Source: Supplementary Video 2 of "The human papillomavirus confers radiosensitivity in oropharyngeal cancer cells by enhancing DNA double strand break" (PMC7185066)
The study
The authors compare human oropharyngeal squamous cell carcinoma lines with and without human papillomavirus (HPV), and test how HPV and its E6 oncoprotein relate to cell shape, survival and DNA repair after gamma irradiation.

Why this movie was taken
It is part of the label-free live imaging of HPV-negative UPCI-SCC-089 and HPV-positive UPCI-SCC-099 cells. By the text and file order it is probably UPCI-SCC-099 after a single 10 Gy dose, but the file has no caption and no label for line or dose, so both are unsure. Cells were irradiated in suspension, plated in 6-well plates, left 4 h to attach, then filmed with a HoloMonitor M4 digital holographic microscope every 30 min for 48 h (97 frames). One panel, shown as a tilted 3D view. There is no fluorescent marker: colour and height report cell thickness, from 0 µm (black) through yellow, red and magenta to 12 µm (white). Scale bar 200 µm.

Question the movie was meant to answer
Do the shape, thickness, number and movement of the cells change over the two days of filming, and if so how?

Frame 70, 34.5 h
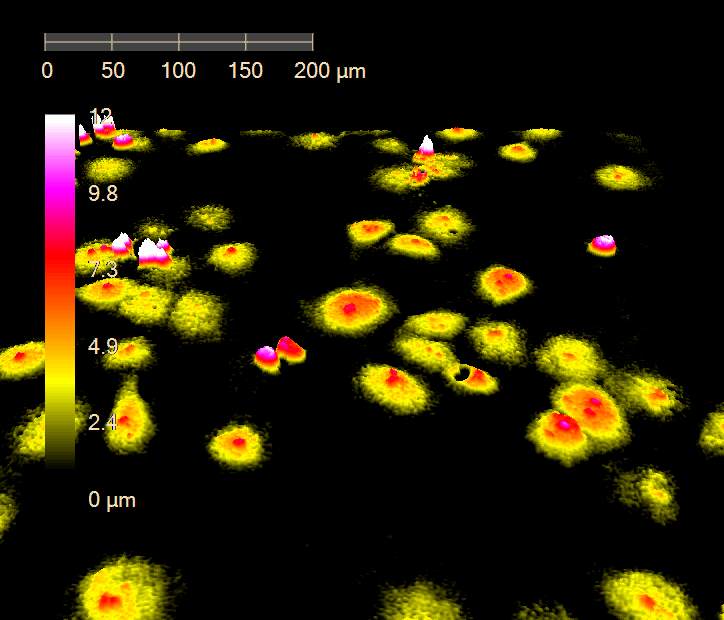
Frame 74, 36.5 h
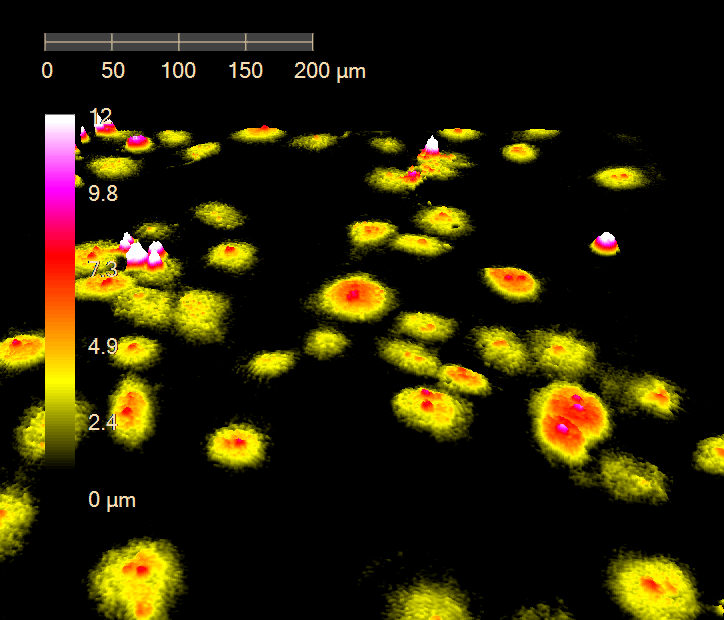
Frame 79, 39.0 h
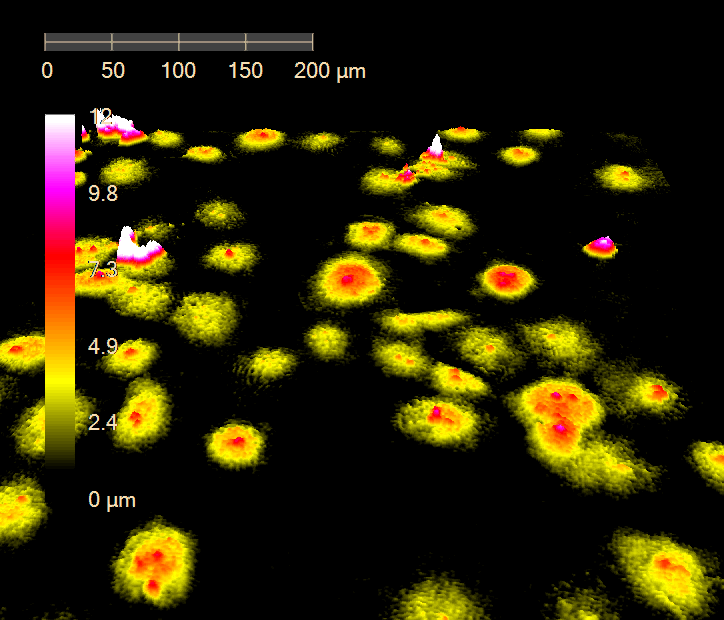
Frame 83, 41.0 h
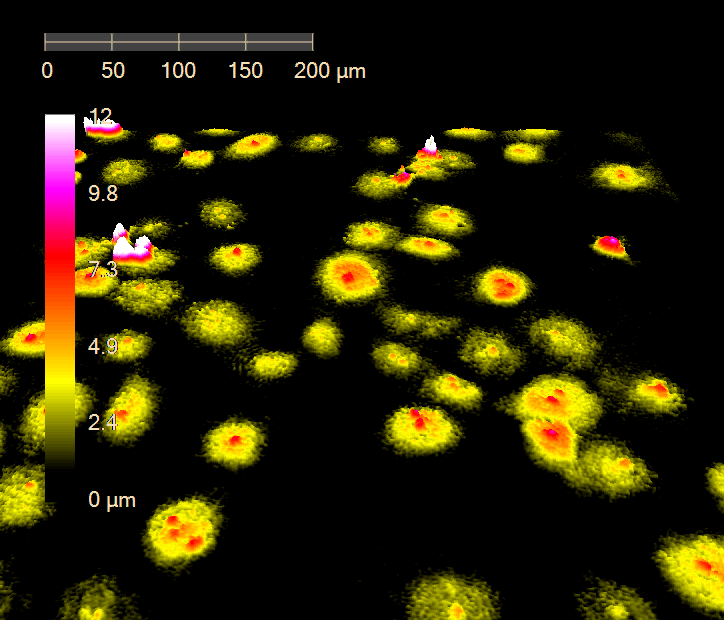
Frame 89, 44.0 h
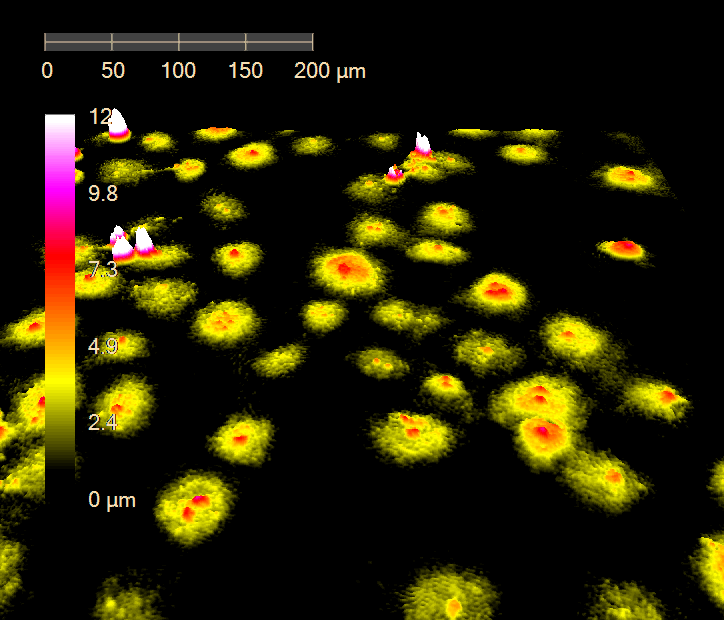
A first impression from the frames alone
A daughter divides again after only about 13.5 h. Frames: the cell born at 34.5 h can be followed to a second division at about 48 h, while the other cell of that birth is not seen to divide. Knowledge: many carcinoma lines need about a day per cycle, and irradiation normally lengthens it. Inference: weak checkpoints may allow a short cycle at small size, or this is a subclone that escaped damage. Sisters differing in timing would be informative.

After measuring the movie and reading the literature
One daughter cell divides again after 13.5 hours
In this film, probably of irradiated throat-cancer cells, one cell that went about 34 hours without dividing finally splits, and one of its two daughters rounds up and splits again about 13.5 hours later while its sister does not divide before the film ends.

Seen: one lineage. A cell left of centre can be picked out from the first frame and shows no division in sampled frames for 33 h. It rounds at 33.5-34 h and splits at 34.5 h into two cells that flatten apart. I tracked both in every frame from 35.5 h. The left daughter's largest step, 18 px at 45.5 h, came with the next object 68 px away, which practically excludes a swap. It rounds at 47.0-47.5 h and is two near-equal linked lobes at 48.0 h. Interval: 13.5 h, within about half an hour. Its sister stays flat to the end, so her cycle is simply longer than 13.5 h. The film stops on the second split; success is unknown.

Count: of 5 births followed (10 daughters), this is the only second division. The other pairs apparently died, apparently re-merged, or ran out of film. Only two daughters, these sisters, were intact and filmed long enough: 1 of 2.

Untested: cause. There is no cell-cycle or DNA marker, no unirradiated movie, and no label for line or dose. The single other movie could not be scored.

Is it remarkable? Probably not. Unirradiated SCC-089 doubles in about 24 h by the text, and bars read by eye give about 17 h in the first day. This movie, flat, enlarging cells at nearly constant number, looks more like irradiated SCC-089 than SCC-099. That is inference and contradicts the file order; for SCC-099, with 48 h doubling, 13.5 h would be odder. HeLa average 16-17 h. The 48 h window also selects for short second cycles.

Radiation need not lengthen a daughter's cycle. In HeLa the delay lies in the irradiated cell's S/G2, and daughters' G1 is not significantly prolonged up to 10 Gy. The long-waiting mother and fast daughter fit that, though her phase is not shown. Sister asymmetry after irradiation is also published.

Against the ordinary reading: the daughter rounds at about 0.64 of her mother's integrated height and is the smallest of four mitotic cells measured. But the view is tilted and saturates at 12 um, so oversized mother, weak size gating and premature mitosis cannot be separated. The height lost at frame 97 (to 0.55) leaves a small chance of fragmentation instead of division.

The paper text, Figures 1-3 and supplement report no lineages or interdivision times. So: a sound observation, n = 1, most likely ordinary cycling after a long first-cycle delay.

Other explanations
(1) Checkpoint failure or premature mitosis at small size (about 10%). For: 0.64 of mother's rounded height; smallest of 4. Against: mother may be oversized, the proxy is biased; needs a DNA marker, not runnable here.
(2) Size-driven shortening: an enlarged mother gives large daughters that spend minimal time in G1 (about 10%). For: Roscovitine-enlarged HeLa have shorter G1. Against: L is small and thin beside its neighbours, and the similar-sized sister did not divide.
(3) Frame 97 is fragmentation or death, not division (about 5%). For: last frame, height loss to 0.55, and the 22 h pair rounded and apparently died soon after birth. Against: about 1 h of smooth rounding, then two near-equal lobes like frames 70-71.
(4) Escaped or undamaged subclone (about 3%). Against: the mother's long delay. No damage marker.
(5) Track swap (<2%). Against: step and neighbour distances.

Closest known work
Nearest: PMC4472673 (opened), FUCCI time-lapse of irradiated HeLa: S/G2 is prolonged in the irradiated cycle; daughters' G1 not significantly prolonged up to 10 Gy; the two daughters not exactly equal. Differs in line; the passages I read give no full second cycle. Left as new: a single 13.5 h second cycle in an oropharyngeal carcinoma line, without markers.
PMC12176655 (opened): multigenerational tracking in U-2 OS and RPE-1 with sister asymmetry in progeny of irradiated cells; many lineages and markers. 
PMC6095894 (opened): enlarged HeLa have shorter G1, minimum about 4 h; HeLa cycle 16.2 h; no radiation. 
PMC4202296 (opened): Chk1 inhibition and G2 arrest in irradiated HeLa; no daughter-cycle passage found. 
PMC6478688 (abstract only): sibling cycle variability in unirradiated MDCK.

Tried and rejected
Track swap: rejected by segmentation tracking of both sisters. Repeated or spliced frames: no duplicate consecutive frames. Flat-phase integrated height as a growth curve: rejected, it swings with background and threshold (L falls to 1194 at frame 93 and is 4835 at frame 96). Other second divisions in the main movie: none in the other 4 followed births (8 daughters), of which none stayed intact and in view for 13.5 h. Correction: my first report said the two-area test in a check also separated the 47 h lower-right pair; that crop missed the pair and covered the neighbouring cells, so the claim is withdrawn. The 47 h division rests on viewing. The two-area test is validated only on frames 69-71.

